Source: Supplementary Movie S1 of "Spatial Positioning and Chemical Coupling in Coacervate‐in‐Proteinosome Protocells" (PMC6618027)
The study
The authors build synthetic, cell-free protocells. Proteinosomes are microcapsules with a crosslinked membrane of BSA-NH2/PNIPAAm protein-polymer conjugates. A charged polymer is enclosed inside, and an oppositely charged small molecule that crosses the membrane is added outside to form a coacervate (a condensed, polymer-rich liquid phase) within the capsule. No living cells are present.

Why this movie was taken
It belongs to the basic description of the first system, in which the membrane and the coacervate both carry negative surface charge. One proteinosome containing FITC-labelled carboxymethyl-dextran (FITC-CMD) is filmed at room temperature after addition of chlorhexidine (CHXD). Green is FITC-CMD and so marks the FITC-CMD/CHXD coacervate; no separate membrane label is described. Single-panel confocal fluorescence time series, taken at 10 frames per second, 14 frames, total duration 1.4 s. Scale bar 20 µm.

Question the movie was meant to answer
How is the labelled coacervate distributed inside the proteinosome, and how does it behave over time, both in the interior and near the edge?

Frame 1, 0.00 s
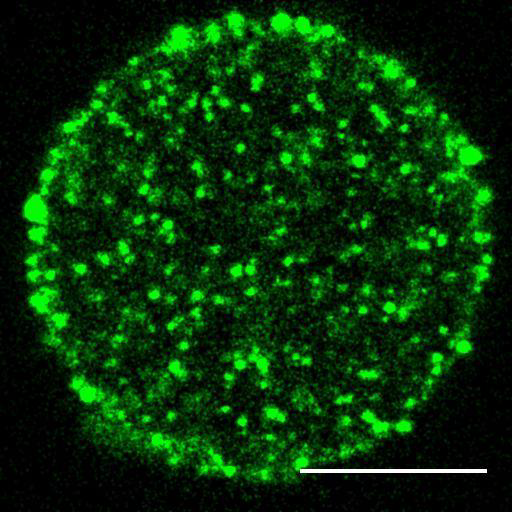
This protocell is a proteinosome, a water-filled capsule whose crosslinked BSA-NH2/PNIPAAm membrane retains the large polyanion FITC-CMD but lets small molecules through, as proteinosome membranes generally do (PMC9814394). Chlorhexidine, a small dication, enters from outside and bridges the dextran's carboxylates. The partly neutralised chains release counterions and condense with the drug into a polymer-rich liquid, the coacervate. Nothing here is alive: charge pairing drives the assembly, and thermal energy should move the droplets. Because membrane and coacervate both carry negative surface charge, the experiment asks where droplets settle when electrostatics should discourage them from wetting the wall.

Phase separation has already happened. FITC-CMD is concentrated in many separate droplets, mostly about 1–1.5 µm across, scattered through a capsule roughly 50 µm wide, with little signal outside, so the membrane is holding the polymer in. The weak haze between them probably combines uncondensed FITC-CMD with droplets out of focus. Droplets also line the inner edge in a broken row rather than a continuous film, so the coacervate is not spreading over the membrane; some of these reach 2–3 µm, while others are no larger than those inside. Several interior droplets touch or sit in pairs, but one frame cannot distinguish sticking, fusion or chance overlap, nor show whether the edge droplets are attached or merely crowded there.

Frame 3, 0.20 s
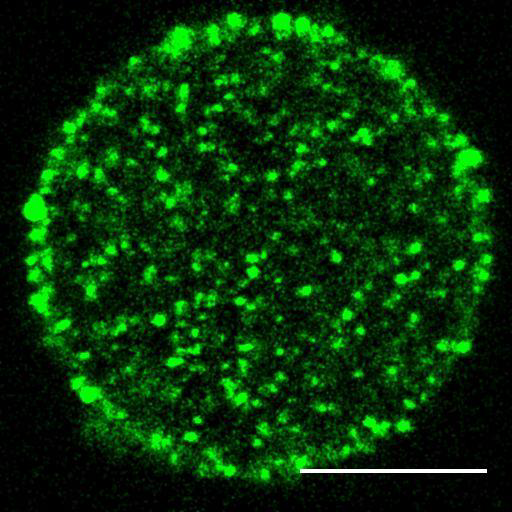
The interior coacervate droplets are freely suspended liquid particles, while those in a layer against the membrane are held in place. The interior pattern reshuffles almost completely between 0.1 s frames, so most droplets cannot be followed individually. The loss of pattern corresponds to typical steps of roughly 1–1.5 µm per frame with no net direction, which fits random motion, with droplets also drifting in and out of the optical section. In water, however, a 1 µm droplet should diffuse only about 0.4 µm in 0.1 s. Diffusion alone, even in pure water, therefore does not account for this: disordered stirring, a true frame interval several times longer than stated, or droplets smaller than they look must contribute.

The big edge droplets keep their positions and neighbours. Their size would slow them only two- to threefold, so they are probably adhering weakly or hindered by the wall, despite like surface charges. They stay compact rather than spreading. Smaller droplets still move beside them, including one now next to a large edge droplet, but no fusion can be established.

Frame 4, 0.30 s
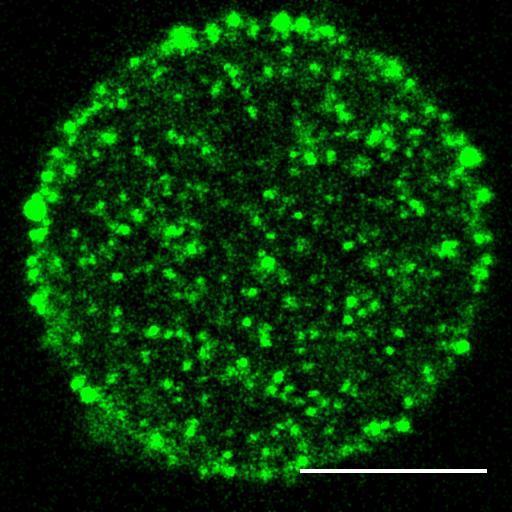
Position at the wall, more than droplet size, decides whether the coacervate moves. Interior droplets have reshuffled again within 0.1 s with no shared direction, while the edge row keeps almost the same arrangement. That row includes many droplets of only about 1–1.5 µm, as small as the mobile ones, yet isolated small edge droplets shift only about 0.1 µm or less between frames. Wall drag alone should not pin such small droplets this well, so weak adhesion or snagging on the protein-polymer membrane looks likely, perhaps through chlorhexidine bridging or local charge patches.

Proximity does not guarantee capture. A small droplet beside a large one at the edge is no longer there, and another just inside the membrane has also gone. The largest edge droplet on that side has lost its side lobe and looks rounder, and a small droplet now sits apart from it at almost the same place. The lobe was therefore probably this neighbour overlapping it, not material that has since fused.

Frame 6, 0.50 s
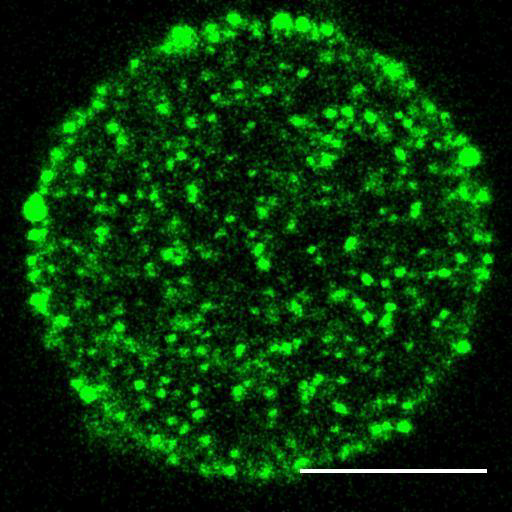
Interior droplets come close together and separate again too quickly to show whether they touch. Near the capsule's centre, a bright droplet with a smaller companion at 0.30 s is replaced at 0.40 s by one lobed body about half a micrometre away, and now by two separate droplets about 1.6 µm apart. If these are the same droplets, they were probably overlapping in depth, or briefly touching while like surface charge resisted coalescence; a turning pair or newcomers are equally possible, because interior droplets typically move more than a micrometre between frames. The modest drift of this group is therefore not evidence that diffusion alone moves the suspension.

The edge row keeps its main members, so wall retention persists. Its population still exchanges locally: a compact droplet has come into focus just inside the wall where there was haze. Lobes on large edge droplets come and go between frames, so a large droplet that looks rounder need not have fused with anything.

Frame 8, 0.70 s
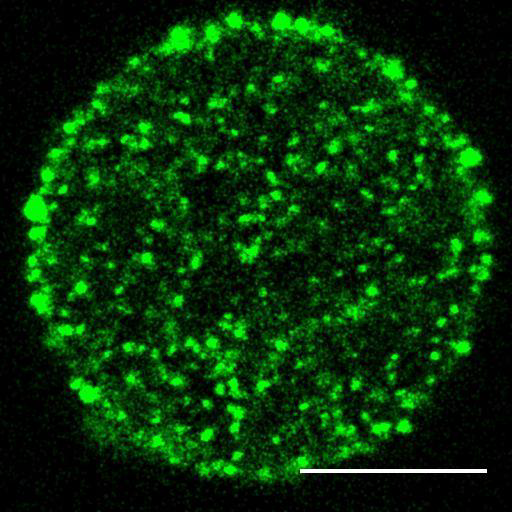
The interior coacervate keeps remixing without visibly coarsening: droplets remain small and numerous, and those in the plane at 0.60 and 0.70 s form new arrangements. The central pair seen at 0.50 s is gone one frame later, with only a dim, irregular cluster there, so it was a passing configuration.

Retention at the membrane is graded over a very short distance. Within about 2 µm of the capsule's outer edge, roughly one layer of droplets, the pattern largely repeats from frame to frame; between 2 and 3 µm it repeats only weakly, and deeper in hardly at all. The main edge droplets hold position, whereas what appears to be one droplet just inside the left-hand wall shifts roughly 0.4 µm, then about 1.1 µm, and another beside a fixed edge droplet disappears. This fits short-range adhesion or snagging, with droplets a micrometre farther in still free. One lobed edge body becomes compact and stays so for two frames; fusion is possible, but its neighbour may simply have left the plane.

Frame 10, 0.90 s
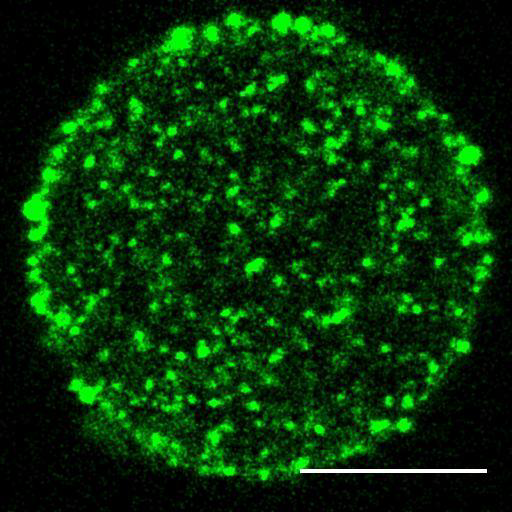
The interior suspension keeps remixing without clear coarsening, and free droplets come within reach of the retained row without a visible capture. Inside the right-hand wall, what looks like one droplet steps about 1 µm along the membrane, then about 1 µm outward, ending within 1.5 µm of a fixed edge droplet. That may be an approach toward capture, but steps of this size are typical of the interior and comparable with the spacing between droplets, so a different droplet coming into focus would look the same, and contact is not yet retention. If it is one droplet, both steps exceed the diffusive estimate near 0.4 µm, as for the suspension as a whole. The edge row holds still, so movement of the whole capsule cannot explain them.

Two elongated bodies, 2–3 µm long, now lie in the interior. They may be doublets, overlapping droplets or merging ones that have yet to round up, but neither has a clear precursor at 0.80 s. A curved chain seen then near the left wall has already gone, so such groupings are probably transient encounters.

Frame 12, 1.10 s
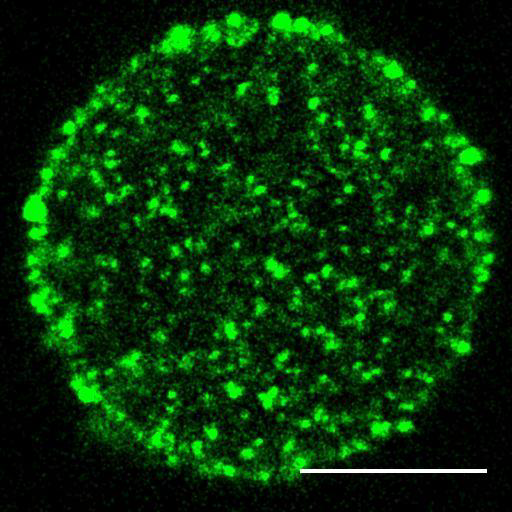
Capture at the wall cannot be followed droplet by droplet, because free coacervate moves about as far between frames as its neighbours are apart. At 1.00 s the nearest bright separate droplet to the one seen approaching the right-hand wall lies 1–1.5 µm farther along the membrane, and the neighbouring edge body has a side lobe. Now only dim signal remains at that place, but a compact droplet sits less than 1 µm from the 0.90 s position. These could be one wandering droplet or several, so neither capture nor escape is shown. Established edge droplets still hold position, so adhesion or snagging probably needs closer or longer contact than a passing encounter.

Interior groupings stay transient. One elongated body is gone by 1.00 s. The central one looks compact at 1.00 s, but a two-lobed body now lies about 2 µm away, so rounding by fusion is not established.

Just inside the upper membrane, a mottled, ring-like patch about 3 µm wide has appeared within 0.1 s; an arched patch of similar size lay inside the lower-left wall at 1.00 s. Clustered small droplets are likeliest; a hollow droplet is possible, as is motion during the scan.

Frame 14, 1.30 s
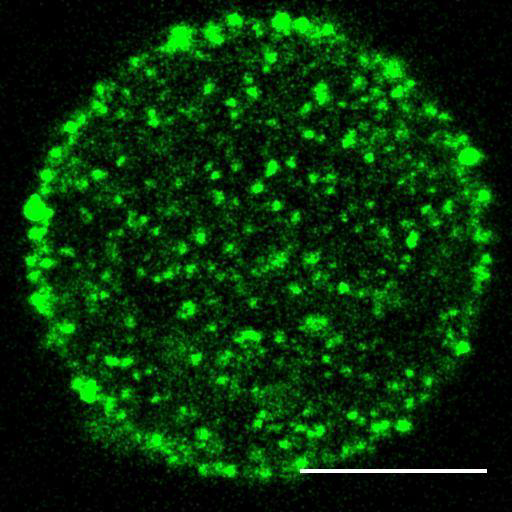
The coacervate ends the recording as it began: a remixing interior suspension inside a nearly fixed, broken row at the membrane, without a continuous film or visible coarsening. Droplets in the plane are as numerous and as small as at the start. Their negative surface charge probably helps keep them from merging, though 1.3 s is too short to call them stable.

The ring-like patch inside the upper membrane is gone by 1.20 s, while the compact edge droplet beside it stays. A passing cluster therefore fits better than a hollow droplet held at the wall. The central two-lobed body is replaced by a compact droplet and a dimmer neighbour about 2 µm apart, then by a diffuse patch, so it was probably not a completed fusion.

Below the large upper-right edge droplet, a small spot is still where it was at 1.10 s, only dimmer at the end. It has stayed within about 0.2 µm since 0.70 s, while free droplets move more than a micrometre per frame, so it is probably a small droplet held near the membrane. Isolated small droplets elsewhere in the row end within about 0.15 µm of where they began. Why the edge row adheres remains unresolved.

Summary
The proteinosome membrane retains the polyanion FITC-CMD while admitting chlorhexidine, a small dication. Their charge pairing condenses the polymer into coacervate droplets. This had happened before 0.00 s, so the movie shows the behaviour of formed droplets, not their nucleation.

Two populations persist. Interior droplets, mostly 1–1.5 µm, form new arrangements every 0.1 s without a common direction, with typical steps of roughly 1–1.5 µm. This is random motion, but faster than Brownian motion of such droplets in water at the stated frame rate. At the membrane, a broken row of nearly 80 persistent spots, some 2–3 µm but about half no wider than about 1.5 µm, holds its positions from 0.00 to 1.30 s; isolated small ones shift only about 0.1 µm or less per frame. Nearly all the fixed signal lies within about 2.5 µm of the capsule edge.

Interior groupings were transient: a central pair was gone by 0.60 s, and elongated bodies at 0.90 s did not lead to demonstrable fusion. A droplet near the right-hand wall at 0.90 s could not be followed, so neither capture nor escape is shown. No coarsening or continuous film appeared: droplet number and size did not change. Like negative surface charge probably limits merging and wetting, but this movie does not test that.

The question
The coacervate is distributed as many separate droplets throughout the interior plane, plus a discontinuous row of often larger droplets at the inner edge. Interior droplets are mobile and remix, whereas the main edge droplets are almost stationary without spreading into a film. Comparing 0.00, 0.30, 0.70, 0.90 and 1.30 s shows both behaviours.

The movie answers the question clearly for distribution in this optical section and for the contrast in mobility. It answers only partly for longer behaviour: 1.3 s cannot establish stability, most interior droplets cannot be followed, and fusion, capture and the cause of edge retention remain unresolved. Only one proteinosome is shown. The paper's z-stack of another capsule (Movie S2) agrees that droplets fill the lumen and that edge signal repeats between neighbouring slices while the interior pattern does not, but its edge row is sparser.

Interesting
1. Edge droplets stay put despite like net surface charge, even many as small as mobile ones. Chlorhexidine bridging, local charge patches or snagging could hold them. Retention is clear; its cause is not. Varying salt, chlorhexidine and membrane charge while tracking droplets, or pulling them with optical tweezers, would test this.

2. The largest droplets lie at the wall in this capsule. Entering chlorhexidine may nucleate coacervate there first, or retained droplets may grow by fusion or capture. Brightness may exaggerate the size difference, and in the z-stack capsule edge droplets are hardly larger than interior ones, so it may not be general; its origin is a guess. Filming from chlorhexidine addition in three dimensions, with a membrane label, would separate these.

3. Interior remixing is faster than diffusion predicts: steps of roughly 1–1.5 µm per frame, against about 0.4 µm per 0.1 s for a 1 µm droplet in water. Disordered flow, a true frame interval several times longer than stated, or droplets smaller than they look could explain it. I am confident of the mismatch, which comes from the whole pattern rather than from single droplets, but not of its cause. Acquisition timestamps, faster volumetric imaging and inert tracer beads would test it.

